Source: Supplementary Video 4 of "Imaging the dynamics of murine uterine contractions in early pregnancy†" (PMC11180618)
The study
The authors film whole mouse uteri outside the body and turn the recordings into space-time maps to measure spontaneous muscle contractions in the estrous cycle, in early pregnancy and in Lpar3 mutants.

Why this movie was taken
It is one of the recordings of non-pregnant uteri at different cycle stages, here estrus. The mouse carries the Rosa mTmG allele, so the tissue expresses a Tomato reporter (red); the authors take a local rise in brightness as contraction and a fall as relaxation or stretch. The freshly dissected uterus is pinned at both ovaries and the cervix in a dish of PBS and filmed on a fluorescence stereo microscope; the movie is cropped to one horn. No drug is mentioned. In the paper's maps, left is toward the oviduct and right toward the cervix; the movie itself is not labelled. The printed clock runs from 0 to about 6 min 6 s, about 1 s per movie frame (Methods: images every 200 ms for 5 min). Scale bar 1 mm.

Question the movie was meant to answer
Does the horn contract spontaneously at estrus, where, and do any contractions travel in a particular direction?

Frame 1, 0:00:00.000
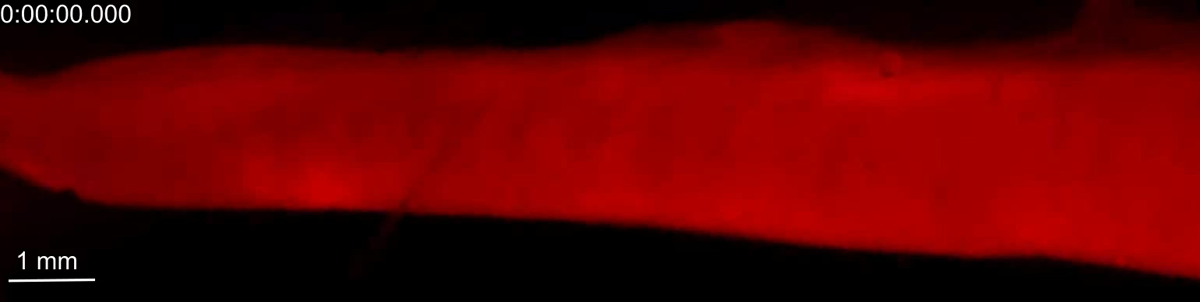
The mouse uterine horn is a muscular tube: an endometrium lines the lumen, surrounded by an inner circular and an outer longitudinal layer of smooth muscle, the myometrium. From other work, myometrial cells generate action potentials without nerve input, calcium enters and activates myosin, and gap junctions pass excitation to neighbouring cells. Circular muscle narrows the tube and longitudinal muscle shortens it. Estrogen before and around estrus generally favours this activity, which may help move sperm and luminal fluid. With ovaries and cervix pinned and the organ isolated in PBS, any rhythm must arise within the tissue, although PBS normally lacks added calcium, which could weaken it.

The mTmG Tomato reporter labels cell membranes throughout the wall, so it reports tissue packing and thickness, not calcium or muscle identity. The test is whether local brightening recurs, and whether it travels toward oviduct or cervix.

At time zero the horn is a smooth tube, about 2 mm wide, narrowing at one end, with no tight constriction ring. Faint tissue along one edge is probably mesometrium. The Tomato signal is already patchy, brightest in spots near both edges, but one frame cannot separate local contraction from standing differences in wall thickness or focus. This is the baseline.

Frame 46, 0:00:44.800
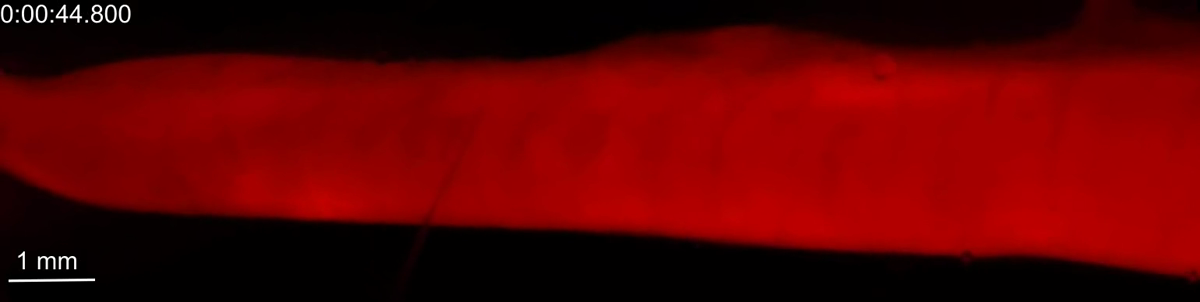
The myometrium stays essentially quiet through these 45 seconds: no ring of circular muscle tightens and no bright band travels toward either end. The horn keeps its width to within 1–2%. Most Tomato patches stay on the same stretches of wall at nearly the same brightness, which supports standing differences in thickness or packing. The exception is the patch on the free edge of the narrower part, which fades by about 4%; by the authors' reading this would be slight relaxation or stretch, though tilt could do it. Faint transverse bands across the middle hold their place, so they are probably wall folds or vessels, not a moving wave.

What does change is posture. The middle and narrower part of the horn slides slowly sideways by roughly 0.1 mm, away from the presumed mesometrial edge, while the wider end barely moves. Both edges shift together, so the tube is bending slightly rather than narrowing. Uneven longitudinal muscle tone could cause this, but passive settling between the pins would look the same.

The quiet could be a pause between bursts of excitation, or weak activity in calcium-poor PBS; one interval cannot tell.

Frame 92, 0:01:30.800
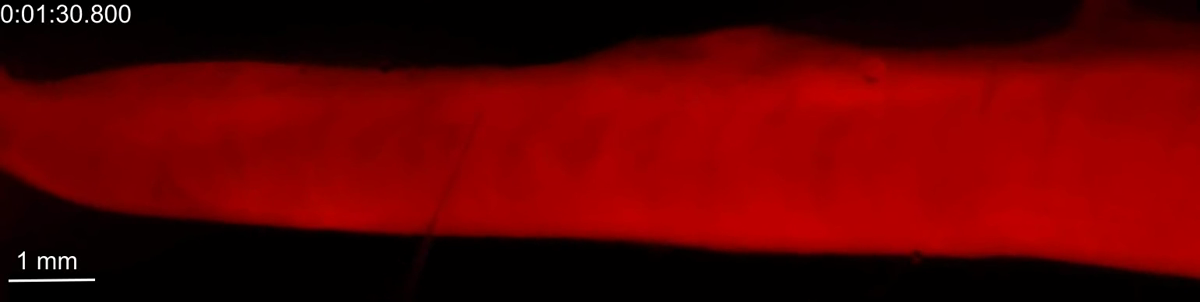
The myometrium still produces no phasic contraction: no ring of circular muscle closes and no bright band travels along the horn. With about 90 seconds now quiet, the silence looks less like a brief gap, though a long pause between bursts remains possible.

The slow bend continues instead. The middle and narrower part of the horn moves roughly another 0.1 mm away from the presumed mesometrial edge, steadily and without rebound, while the wider end barely shifts sideways. A landmark on the wider wall also slides about 0.1 mm toward the narrower end, so there is a small lengthwise movement too. A twitch would rise and relax; this one-way creep fits passive settling or a slow change in longitudinal tone.

The first local sign of tone may be beside the bulge on the mesometrial edge. There the Tomato signal has begun a faint, steady rise of about 3% and the tube widens by about 3%, as expected if the wall starts to shorten lengthwise and thicken. The patch at the free edge of the narrower part meanwhile dims by another 5%, which the authors would read as relaxation or stretch; tilt as the wall shifts could contribute to both.

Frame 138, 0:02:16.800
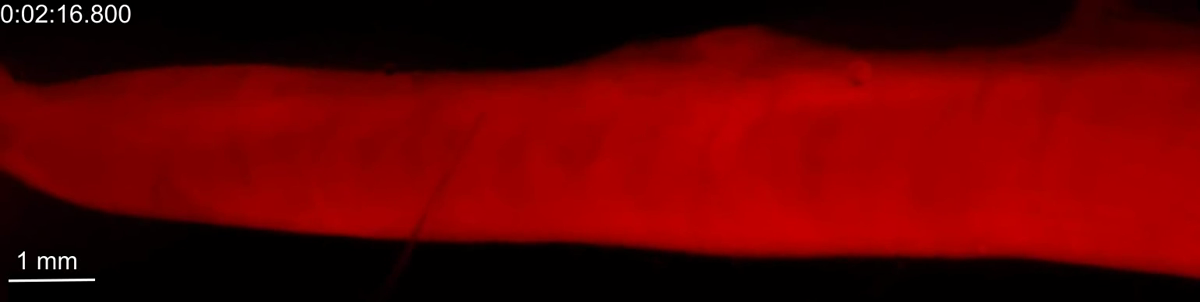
The middle of the horn now seems to be shortening slowly along its length, probably through tonic tension in the longitudinal muscle. The landmark on the wider wall creeps steadily about 0.17 mm further toward the narrower end, and the bulge on the mesometrial edge moves the same way by less. A small mark on the narrower part's edge shifts about 0.05 mm toward them, so the stretch between the marks loses about 4% of its length.

The wall beside the bulge changes as a shortening wall should. Its Tomato signal rises by about another 5%, along a pale curved band just over 1 mm long, and the tube there is now about 9% wider than at the start. Denser membrane packing in a shorter, thicker wall would do both, though focus could add to the brightness. That makes purely passive settling, which I favoured earlier, less convincing, but tilt or pin slack is not excluded.

The circular layer still shows no ring, and the sideways bend continues more weakly. Nothing rises and relaxes or travels as a wave, so there is no direction of propagation to report. The patch at the narrower part's free edge keeps dimming.

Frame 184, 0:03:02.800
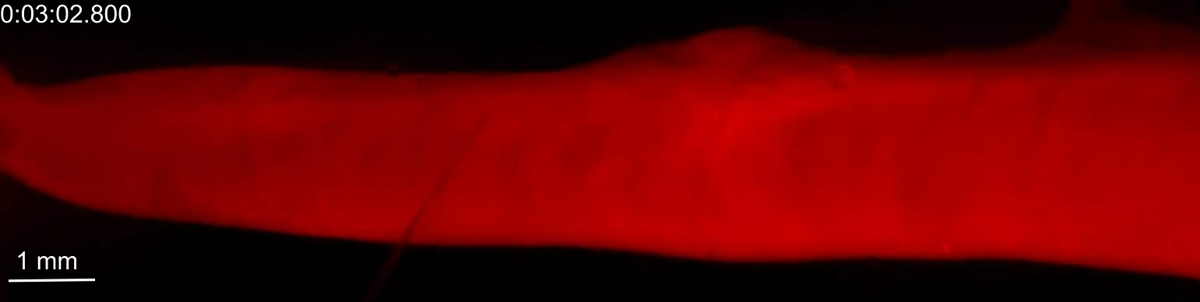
The longitudinal muscle probably keeps shortening the middle of the horn, and this is the fastest interval so far. The landmark on the wider wall creeps about 0.2 mm further toward the narrower part, at a fairly even pace, while the small mark on the narrower edge moves about 0.05 mm the other way. The tissue between them therefore loses another 4–5% of its length. The bulge on the mesometrial edge barely moves, so much of the shortening lies between it and the landmark.

The curved band of wall beside the bulge brightens by another 6–7%, faster than before, and lengthens from just over 1 mm to about 1.6 mm. By the authors' reading this is contraction: membranes pack more densely as the wall shortens and thickens, although tilt or focus could contribute. The brightening does not relax, and its peak stays beside the bulge while its borders widen, so it looks like a slow rise in local tone that takes in more wall rather than a propagated burst. Circular muscle still forms no ring; the free edge beneath the band bows outward slightly. Slack at the pins remains an alternative, but would not readily explain inward movement from both sides.

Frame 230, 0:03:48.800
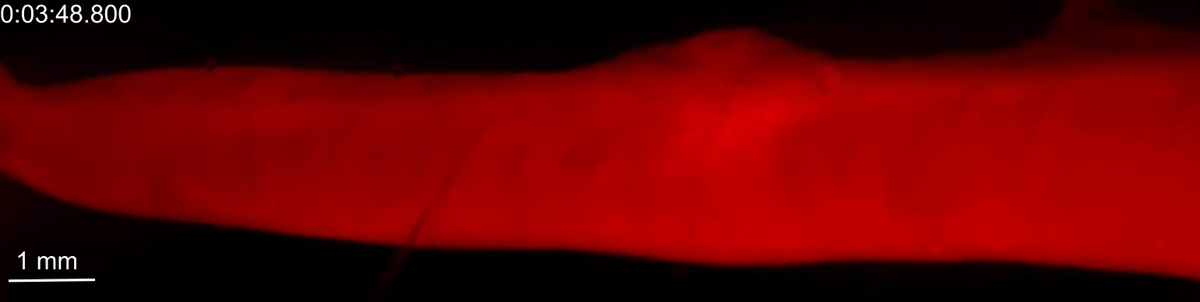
The longitudinal muscle beside the mesometrial bulge probably goes on shortening, but the rate has begun to ease and neighbouring wall is joining in. The landmark on the wider wall creeps another 0.15–0.2 mm toward the bulge, whose crest hardly moves, so the gap between them loses 10–15% of its length. Creases further into the wider wall move the same way by smaller amounts, while the mark on the narrower edge advances slightly from the other side. Overall, the stretch between the two landmarks loses another 4%. A short piece of wall around the landmark, stretched until now, starts to shorten, as if tone were reaching it.

In the shortened wall, the Tomato signal gathers into a brighter patch crossed by fine oblique creases, consistent with denser, buckled tissue; folding or tilt could add to the brightness. The signal rises by about 3%, half the previous step.

The patch strengthens without relaxing and its peak stays put, and the circular layer still does not narrow the tube, which is slightly wider again beside the bulge. This looks like sustained local tone, not a propagated phasic contraction. Slack feeding in from the wider end's pin remains possible.

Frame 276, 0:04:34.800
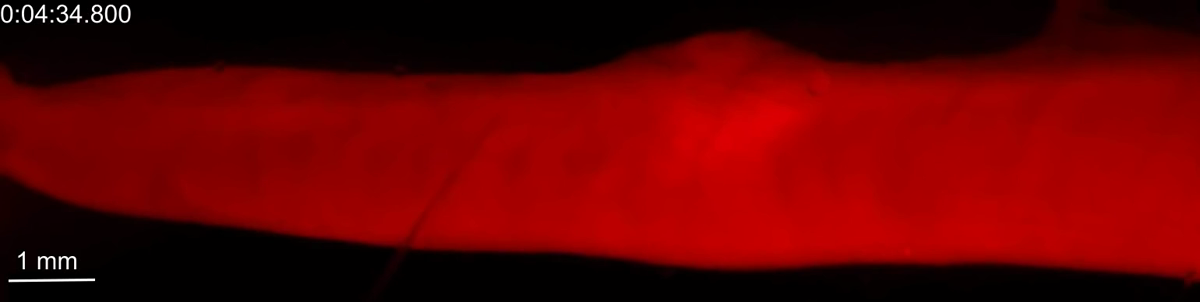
The longitudinal muscle around the mesometrial bulge probably keeps its tone and still shortens the wall, though more slowly than before. The landmark on the wider wall creeps only about 0.13 mm further toward the bulge, whose crest hardly moves. The mark on the narrower edge advances by only about 0.03 mm from the other side, so the stretch between the two loses about 3% of its length, mostly from the wider side. The wall next to the bulge has almost stopped shortening, while the short pieces flanking it on both sides still shorten.

The Tomato patch by the bulge brightens by another 2–3% and broadens to nearly 2 mm without relaxing, its peak staying beside the bulge. That fits packing of buckled tissue that gradually takes in more wall; tilt could contribute. The circular layer still forms no ring, and the tube beside the bulge is now about 15% wider than at the start, as expected of a tube shortening along its length. The mainly one-sided drawing-in leaves slack from the wider end's pin possible. This remains a slow, sustained change, with no phasic wave or single direction of travel.

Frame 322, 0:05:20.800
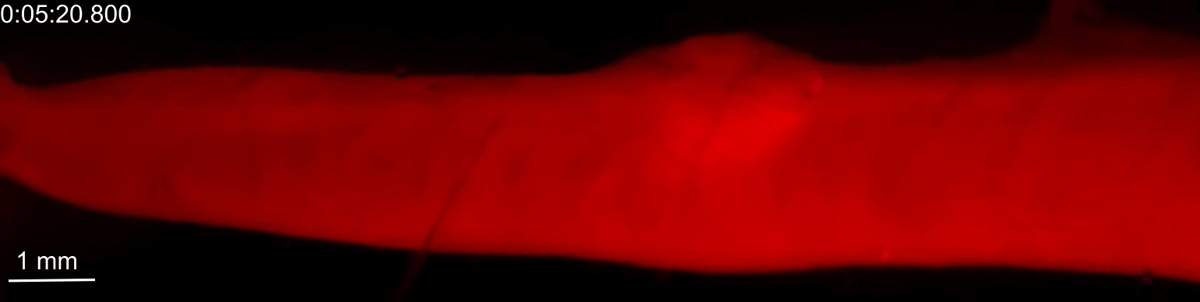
The longitudinal muscle around the mesometrial bulge probably holds its tone while the shortening winds down. The landmark on the wider wall creeps only about 0.06 mm further toward the bulge, half the previous distance, without rebounding. The mark on the narrower edge hardly moves, so the stretch between the two loses little more than 1% of its length. What shortening remains lies mainly in the wall flanking the bulge rather than beside its crest.

The stalk of presumed mesometrium further along creeps the same way by a similar small amount. Creases in the wider wall between landmark and stalk lie further apart than at the start, so this part is being stretched as well as drawn along. A pull from the shortened segment would do that, whereas simple slack at a pin would not stretch it.

The Tomato patch brightens by under 2% and stays in place, and its creases deepen slightly, which fits sustained buckling. The slowing without relaxation suggests that muscle tension is coming into balance with the load from the pinned ends. The circular layer forms no ring and no band travels, so after more than five minutes this horn shows slow tone-like change but no propagating contraction.

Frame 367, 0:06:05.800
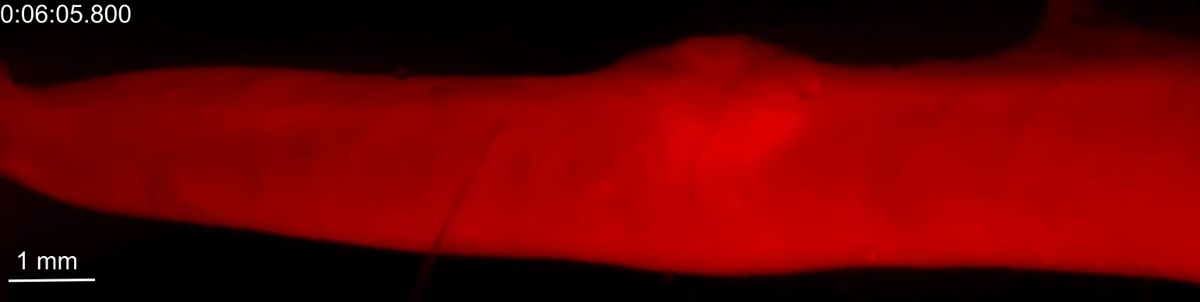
The longitudinal muscle beside the mesometrial bulge probably keeps its tone to the end of the recording, with almost no further shortening. The landmark on the wider wall creeps only about 0.03 mm more toward the bulge, half the previous distance, with no rebound, and the mark on the narrower edge stays put. The approach to a plateau fits tension that has come to balance the load from the pinned ends, although a pin that has stopped giving would look similar.

The Tomato patch stays bright on the creased wall beside the bulge, gaining about 1% more. It shows no relaxation phase, and only its borders have crept outward. The circular layer still closes no ring; the tube beside the bulge is about 18% wider than at the start.

Over six minutes, then, this estrous horn shows slow shortening, widening and bending, but no cycle of contraction and relaxation and no travelling band. Calcium-poor PBS could have damped excitation, but the authors' diestrous horn shows repeated moving contractions, presumably in the same bath, so the bath alone is a weak explanation. This one horn need not represent estrus in the animal.

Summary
The uterine horn is a tube with inner circular muscle that narrows it and outer longitudinal muscle that shortens it. From other work, myometrial cells excite themselves without nerves and pass excitation through gap junctions (PMC13134432). Tomato marks membranes, so its brightness reports tissue packing, not calcium.

For the first 90 seconds the horn mainly bent sideways, while a Tomato patch on the free edge of its narrower part faded by almost 10%. Wall beside the mesometrial bulge began to brighten faintly within that time, then shortened and brightened fastest from about 1:30 to 3:50 and approached a plateau by 6:05, probably through slow longitudinal tone. The distance between one landmark on each side of the bulge fell by about 20%, mostly because the wider-side landmark moved nearly 1 mm. The same wall brightened by about a quarter, creased, and stayed bright, and the tube there widened steadily by up to 18%. That fits lengthwise shortening, though tilt could contribute. No narrowing ring formed.

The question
The movie answers this partly. The horn probably develops one slow, sustained contraction beside the mesometrial bulge. Under the authors' brightness reading this is contraction, but creasing, tilt or give at a pin could produce part of it. The bright stretch keeps its peak beside the bulge and widens from about 1 to 2 mm, and shortening later reaches the wall on both flanks, so no single direction can be assigned. This agrees with the authors' caption, which reports no directional bias for this horn. The landmark's movement toward the narrower end is wall displacement, not propagation. Across all frames, about 1 s apart, no place shows repeated contraction and relaxation, whereas the authors' diestrous horn shows repeated cycles and moving bands under the same test, and their other estrous horn shows fronts moving one way, which they caption as a contraction toward the oviduct.

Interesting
First, the wall beside the bulge shortens while wall further into the wider part lengthens by 15–20%, seen in several wall creases as well as between landmark and mesometrial stalk. A contracting segment may be pulling on more compliant neighbours, which argues against simple slack, although the wider end at the edge of view also moves inward by about 0.35 mm. Confidence is moderate. Tracking surface beads on both faces, then adding nifedipine, would test it.

Second, wall in the mesometrial half beside the bulge shortens by up to 20% and brightens most, the free half by about half as much, while the horn bows toward its free side. Muscle tone may differ around the circumference. Confidence is low, because much of the bend came before the shortening and settling could cause it. Repeating with the mesometrium removed, or with the horn turned over, would help.

Third, tone rises without rhythm. In rat uterus, spontaneous contractions depend on external calcium, while oxytocin can still evoke some force from internal stores (PMC4332211). Calcium-poor PBS might therefore favour tone over rhythm, but the authors' diestrous horn contracts rhythmically, presumably in the same bath. Cycle stage, residual calcium in the tissue, time since dissection or damage are alternatives. This is speculative. Comparing PBS with warmed, oxygenated, calcium-containing saline at each stage, using GCaMP and force recording, would separate them.

